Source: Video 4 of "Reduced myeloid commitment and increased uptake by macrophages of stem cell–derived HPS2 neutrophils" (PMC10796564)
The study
Hermansky-Pudlak syndrome type 2 (HPS2) is caused by AP3B1 mutations, which affect the AP-3 protein-sorting complex; patients have low neutrophil counts. The authors differentiate induced pluripotent stem cells (iPSCs) from an HPS2 patient and a healthy donor towards neutrophils and compare them.

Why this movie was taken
To watch patient-derived cells together with macrophages. HPS2 iPSC-derived cells (line HPS2-90, culture day 25, maturing towards neutrophils) were labelled with CellTracker Red, shown in magenta. Macrophages grown from healthy-donor blood monocytes with M-CSF were labelled with DiO dye, shown in green. They were mixed at 3 iPSC-derived cells to 1 macrophage, and imaging began within 5 min, at 37°C. Confocal z-stacks (40x) were turned into computed 3D surfaces, with thresholds set by hand for display. It is a single-panel close-up of one macrophage inside a 3D box; the viewing angle differs between the first and last frames. The printed clock (h:min:s) runs from 0:00:00 to about 2:15:30. Scale bar 20 µm. A separate movie shows healthy-donor cells.

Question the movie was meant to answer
How do the HPS2 cells and the macrophage behave towards each other over time?

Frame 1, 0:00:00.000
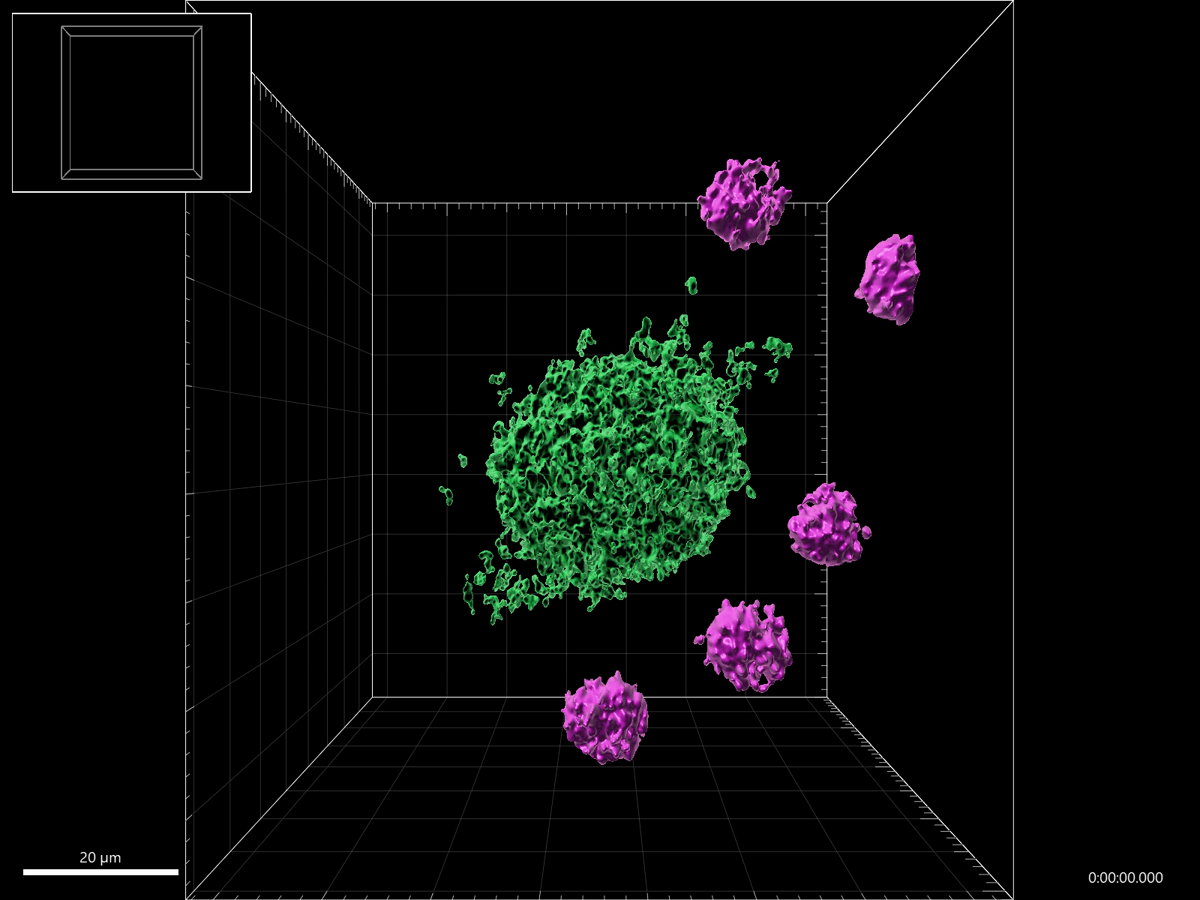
The system is a pairing of a professional phagocyte with the cells it may clear. The macrophage, grown from healthy-donor monocytes in M-CSF, carries DiO in its membranes; the HPS2 cells, maturing towards neutrophils, hold CellTracker Red in their cytoplasm. AP-3 normally sorts cargo from endosomal and Golgi compartments to lysosome-related organelles, including neutrophil granules, and its loss in HPS2 goes with low neutrophil counts. In healthy tissue, macrophages remove aged or dying neutrophils by efferocytosis: they read surface signals such as exposed phosphatidylserine, wrap the target in an actin-driven cup and digest it in a phagosome. The co-culture probes whether this macrophage contacts, holds or engulfs patient cells, or whether those cells move on their own.

At the start the two populations are still separate. The macrophage, roughly 30 µm across, has scattered membrane pieces around its edge, especially at two opposite ends; these are probably thin protrusions or lamella that the surface threshold breaks up. Five HPS2 cells, each about 10 µm, lie along one side, compact and mostly rounded, with a clear gap from the macrophage body. No HPS2 signal shows in the macrophage, though its opaque surface could hide internal material. Neither dye reports whether the HPS2 cells are viable or apoptotic.

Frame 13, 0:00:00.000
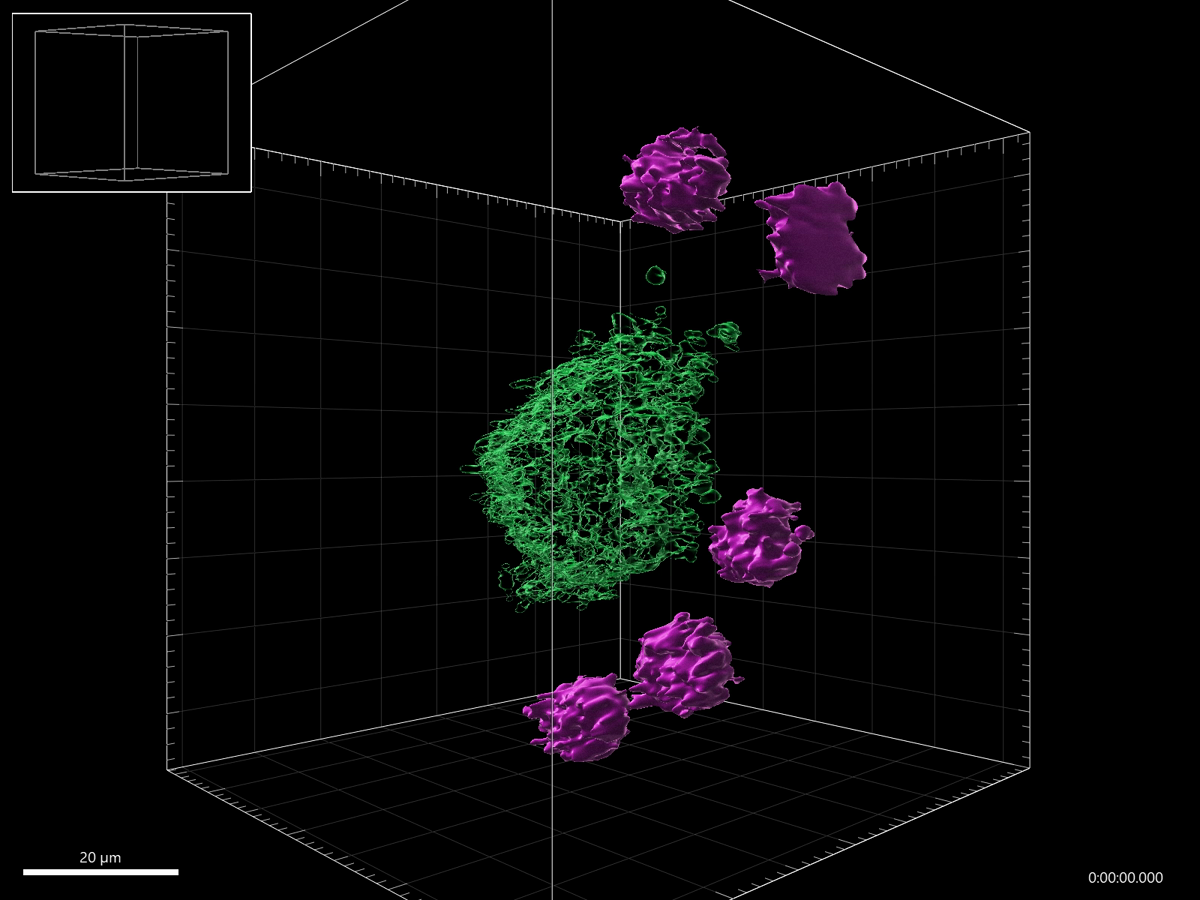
The cells have not acted yet. The clock still reads zero and only the viewpoint rotates, so the apparent narrowing of the gaps, both between the macrophage and its nearest HPS2 cell and between the two lowest HPS2 cells, is perspective rather than migration or adhesion.

The oblique view does refine the starting state. The macrophage's DiO signal now appears as an open meshwork, probably plasma membrane and internal membranes broken up by the threshold. No CellTracker-labelled body shows through it, which eases the earlier concern that an opaque surface hid ingested material and makes a whole engulfed HPS2 cell at the start less likely. Small or dim fragments could still be missed.

One HPS2 cell has a flat face where the imaged volume cuts it off, so its narrow shape in the first view should not be read as polarisation. The other four remain compact and separate from the macrophage body.

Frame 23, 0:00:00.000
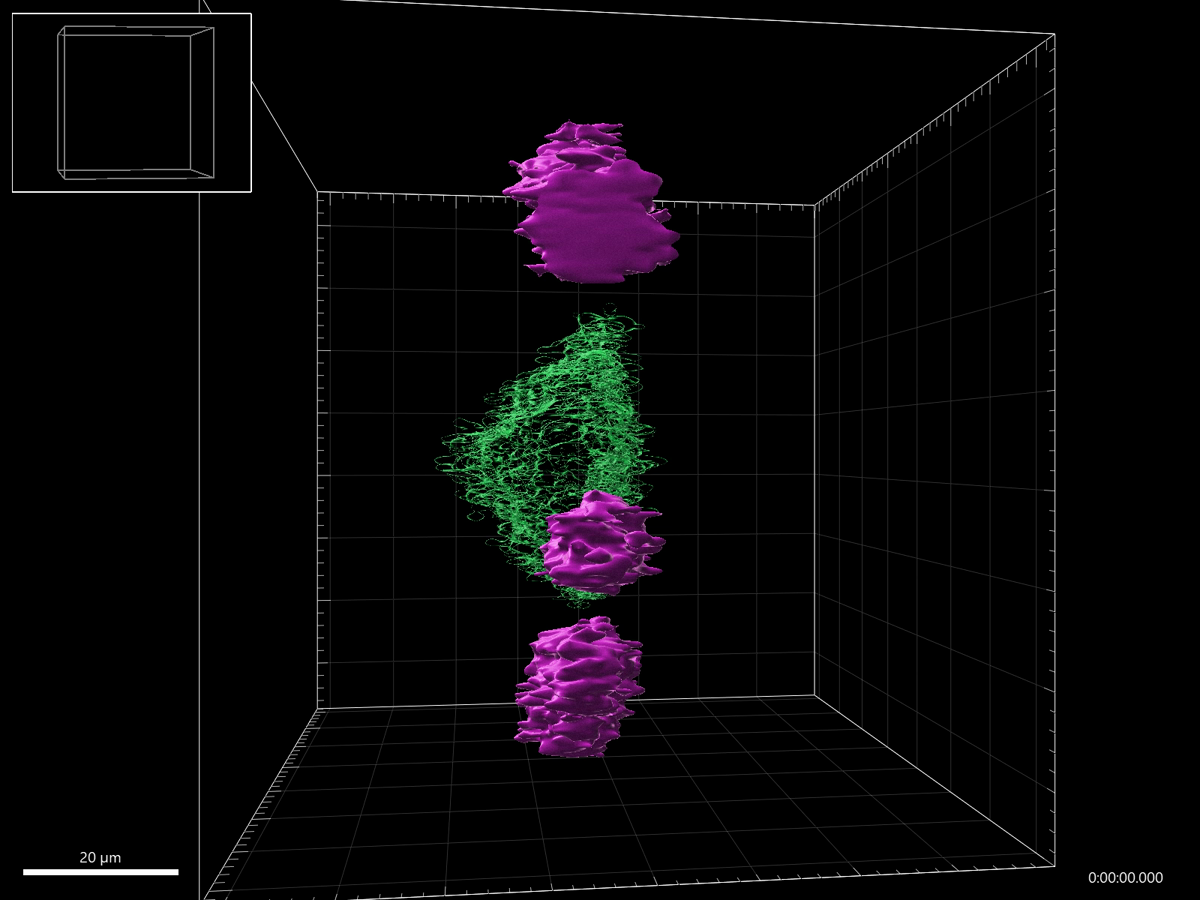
The cells have still not acted: the clock remains at zero, and the HPS2 cell now overlapping the macrophage simply lies in front of it along the line of sight, so this is neither contact nor uptake.

The side-on view does suggest how the cells sit. The macrophage has a dome-like profile, with one flatter face and a peak opposite, as expected of an adherent cell spread on the dish. The HPS2 cells line up beside that flatter face, so they have probably settled onto the same surface within the few minutes since mixing. If so, any encounter would probably begin at the macrophage's spread edge rather than on top of its dome. Axial blur may exaggerate the cells' height.

The macrophage's interior has a DiO-poor hollow, probably the nucleus or a large vacuole. No CellTracker-labelled body is visible there, so the hollow is not evidence of an ingested HPS2 cell.

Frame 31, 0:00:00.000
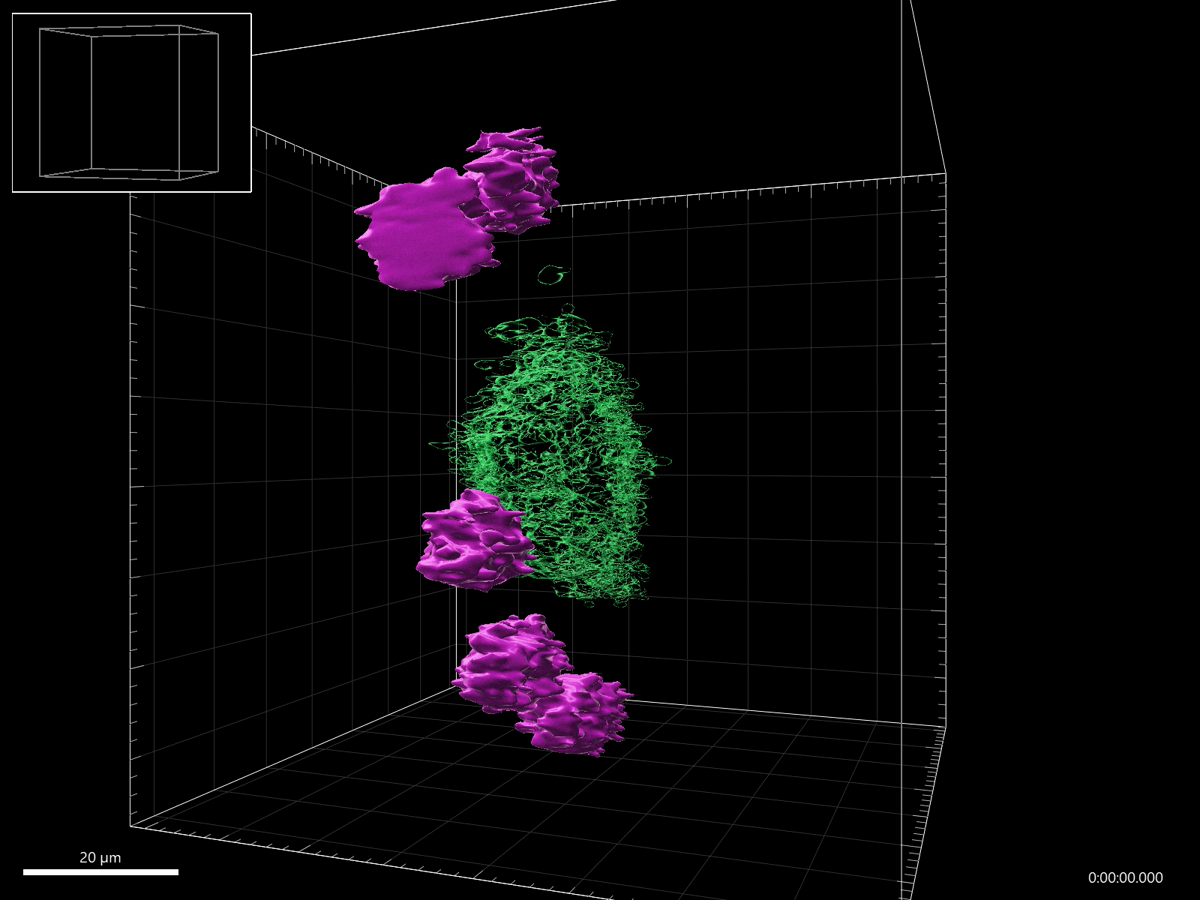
The cells have still not acted: the clock stays at zero and only the viewpoint turns, so the nearest HPS2 cell's shift from in front of the macrophage to its flank confirms that the earlier overlap was line-of-sight, not contact.

This angle shows a small DiO-positive ring standing apart from the macrophage's tapered end, in the gap towards two of the HPS2 cells. It was hidden behind an HPS2 cell in the side-on view. It is probably part of a thin protrusion whose connecting stretch falls below the surface threshold, though a shed vesicle or membrane fragment is also possible. It fits the scattered edge pieces seen at the start, and does not show the macrophage reaching for a target.

The DiO-poor hollow is now largely covered by meshwork, consistent with a compartment enclosed within the cell, and still no CellTracker signal shows inside. All five HPS2 cells remain outside the macrophage as the starting point for any encounter.

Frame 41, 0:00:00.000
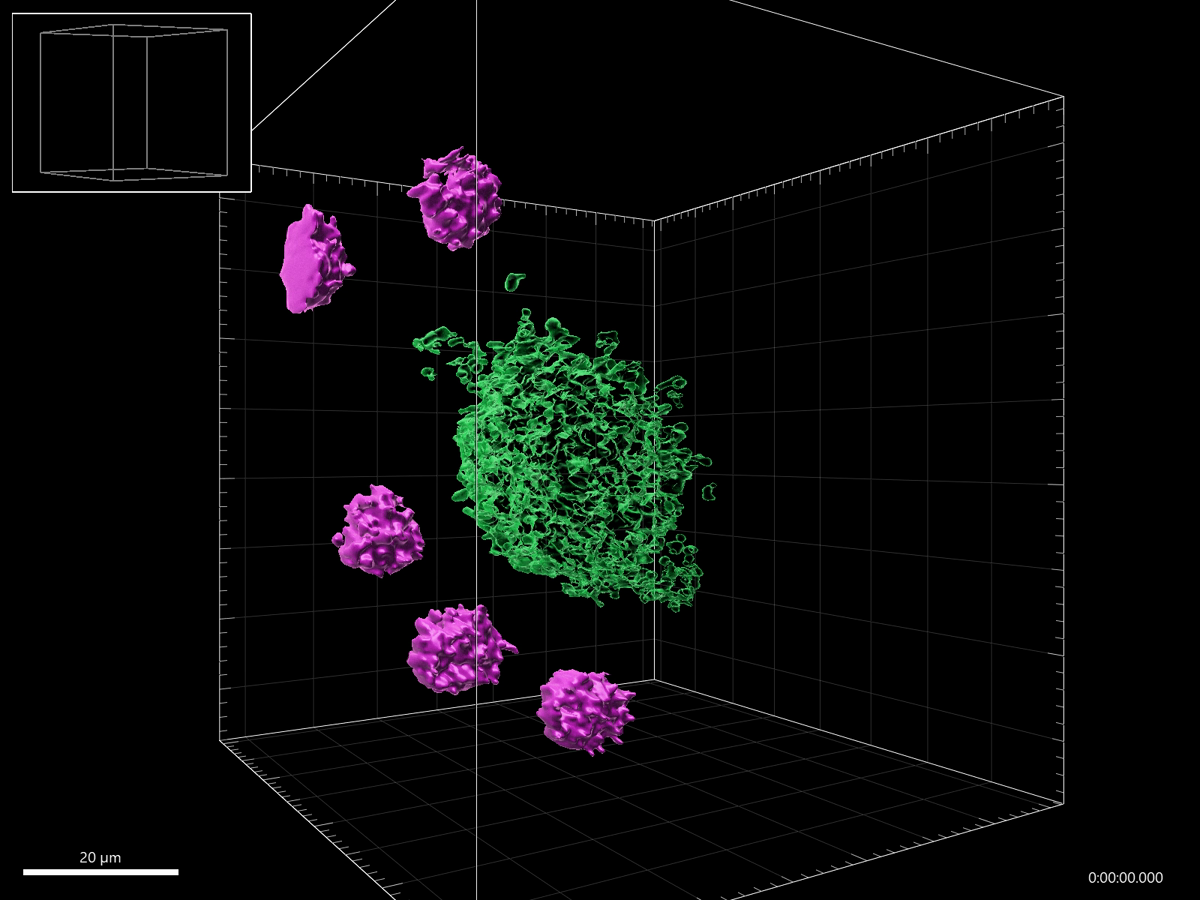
The cells have still not acted: the clock reads zero and only the viewpoint turns. The HPS2 cells that overlapped one another in the previous view now stand apart, so neither pair was clustered. The nearest HPS2 cell also has a clear gap of a few micrometres from the macrophage body, so no contact is evident at the start.

The macrophage's small DiO-positive outlying pieces lie on several sides, including the side away from the HPS2 cells. This fits a cell whose thin ruffles or protrusions are spread around its margin, rather than one already extending towards a target, though membrane fragments remain possible. No CellTracker-labelled body shows through its mesh.

The HPS2 cells appear knobbly here but ridged from the side. Because that texture depends on viewing angle and surface rendering, it should not be read as apoptotic blebbing or active ruffling.

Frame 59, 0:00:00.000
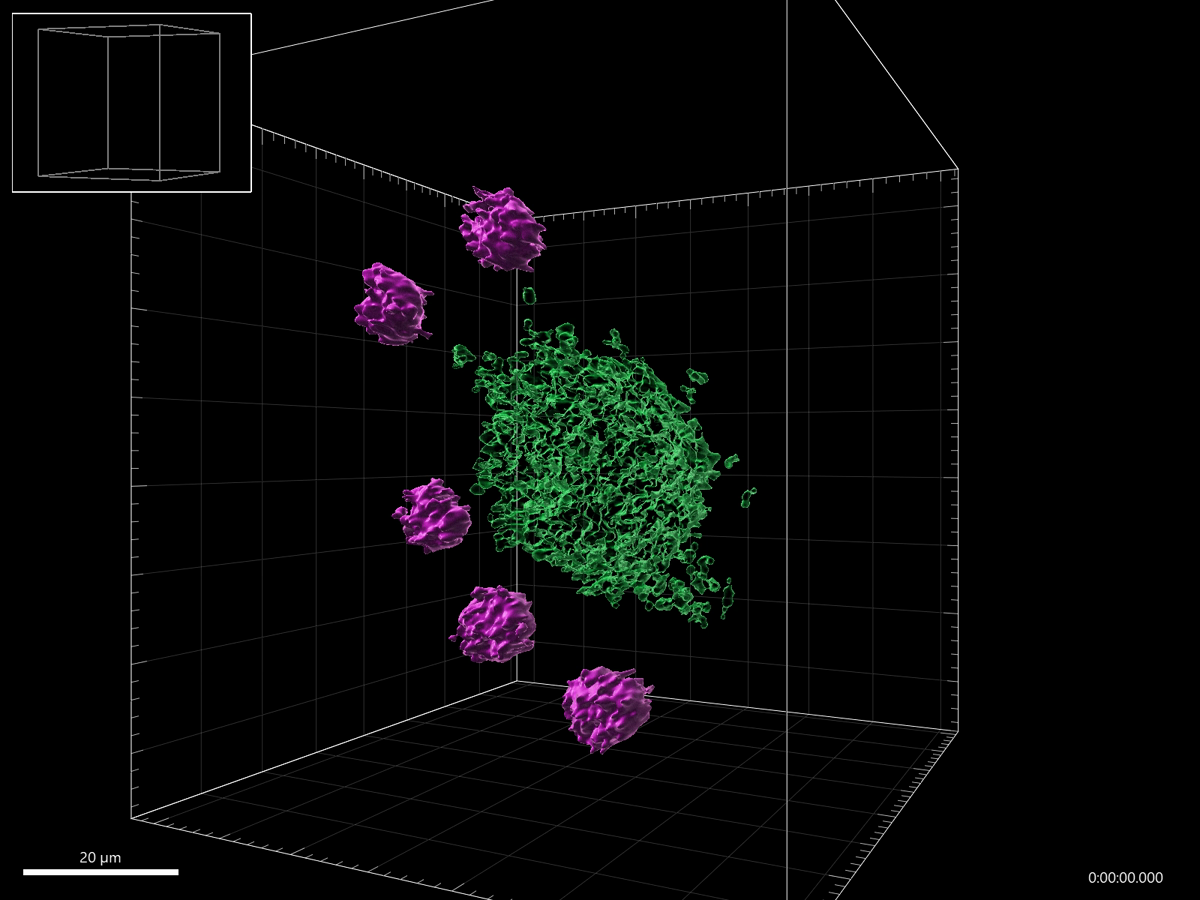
The cells have still not acted: the clock reads zero and only the viewpoint turns. The apparent narrowing between the macrophage and its nearest HPS2 cell is therefore perspective. A gap remains visible throughout the turn, so this pair starts close but shows no contact that would suggest tethering or a phagocytic cup.

The macrophage presents a nearly continuous DiO meshwork from this side, with a rounded body and a ragged, tapering extension pointing away from most of the HPS2 cells. That extension is probably a thin lamella or retraction tail, and a still cell cannot tell us which. The small DiO-positive ring stays detached from every angle, so a faint connecting protrusion and a free membrane fragment both remain possible.

No CellTracker-labelled body shows in the mesh, although its density here would hide small internal pieces. All five HPS2 cells remain outside, including the one truncated by the volume edge.

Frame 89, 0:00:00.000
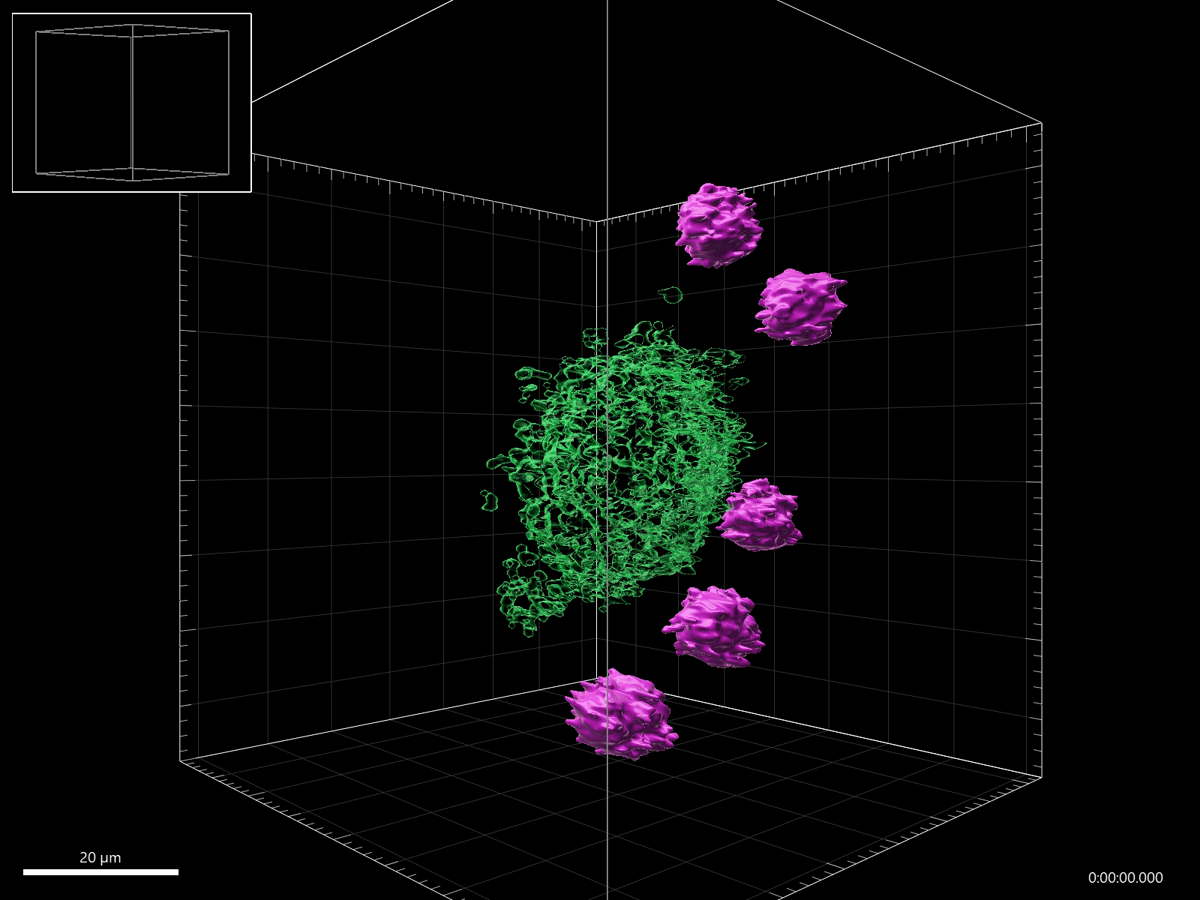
The cells have still not acted: the clock reads zero and only the viewpoint turns. The nearest HPS2 cell seems to pass into the macrophage and out on its other side, but it is simply seen through the mesh from behind, so this is not engulfment.

That alignment serves as a useful check. Because a CellTracker-labelled cell shows clearly through the macrophage's DiO meshwork, a whole ingested HPS2 cell should show too, and none does. This strengthens the case that the macrophage starts without a whole labelled cell inside, though small or dim fragments could still escape the threshold.

The opposite side view repeats the dome profile and the DiO-poor hollow beneath its peak, as expected if the nucleus lies in the thick centre of a spread cell. The ragged extension lies low, near the flatter face, so it is probably adherent lamella or a tail rather than a protrusion reaching up into the medium.

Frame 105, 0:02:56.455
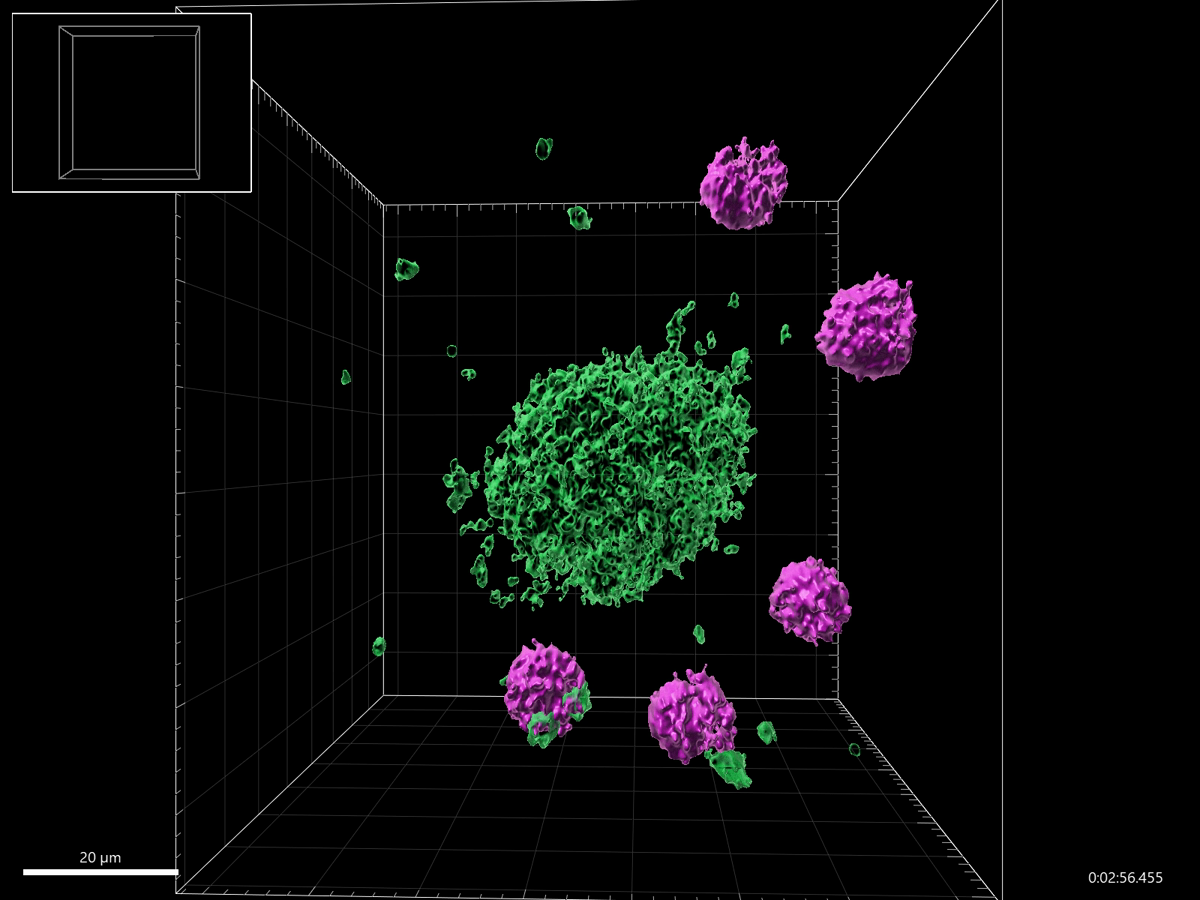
The HPS2 cells are now moving relative to an almost stationary macrophage, and this is the first real change. Three of them lie roughly 8-11 µm, about one cell diameter, from where they started. The nearest has slid along the macrophage's flank with its gap widened, and the two lowest have shifted to a position below it. Because the directions differ and the macrophage stays put, this is not stage drift. The cells remain round, without a clear leading edge or tail, so loosely attached cells carried by the medium are as plausible as neutrophil-like crawling. The cell earlier cut off by the volume edge now looks whole, confirming that its flat face was truncation.

The macrophage's low ragged extension has mostly gone, probably by retraction, while other edge pieces have rearranged. DiO-positive bodies now lie well away from it, and some sit on or beside the two lowest HPS2 cells. They all appear together, scattered across the field, in a single step just after the clock starts, so they are probably pre-existing debris, shed membrane or dye particles that the display had hidden, rather than material the macrophage has just released. They do not establish capture. No HPS2 cell has been engulfed.

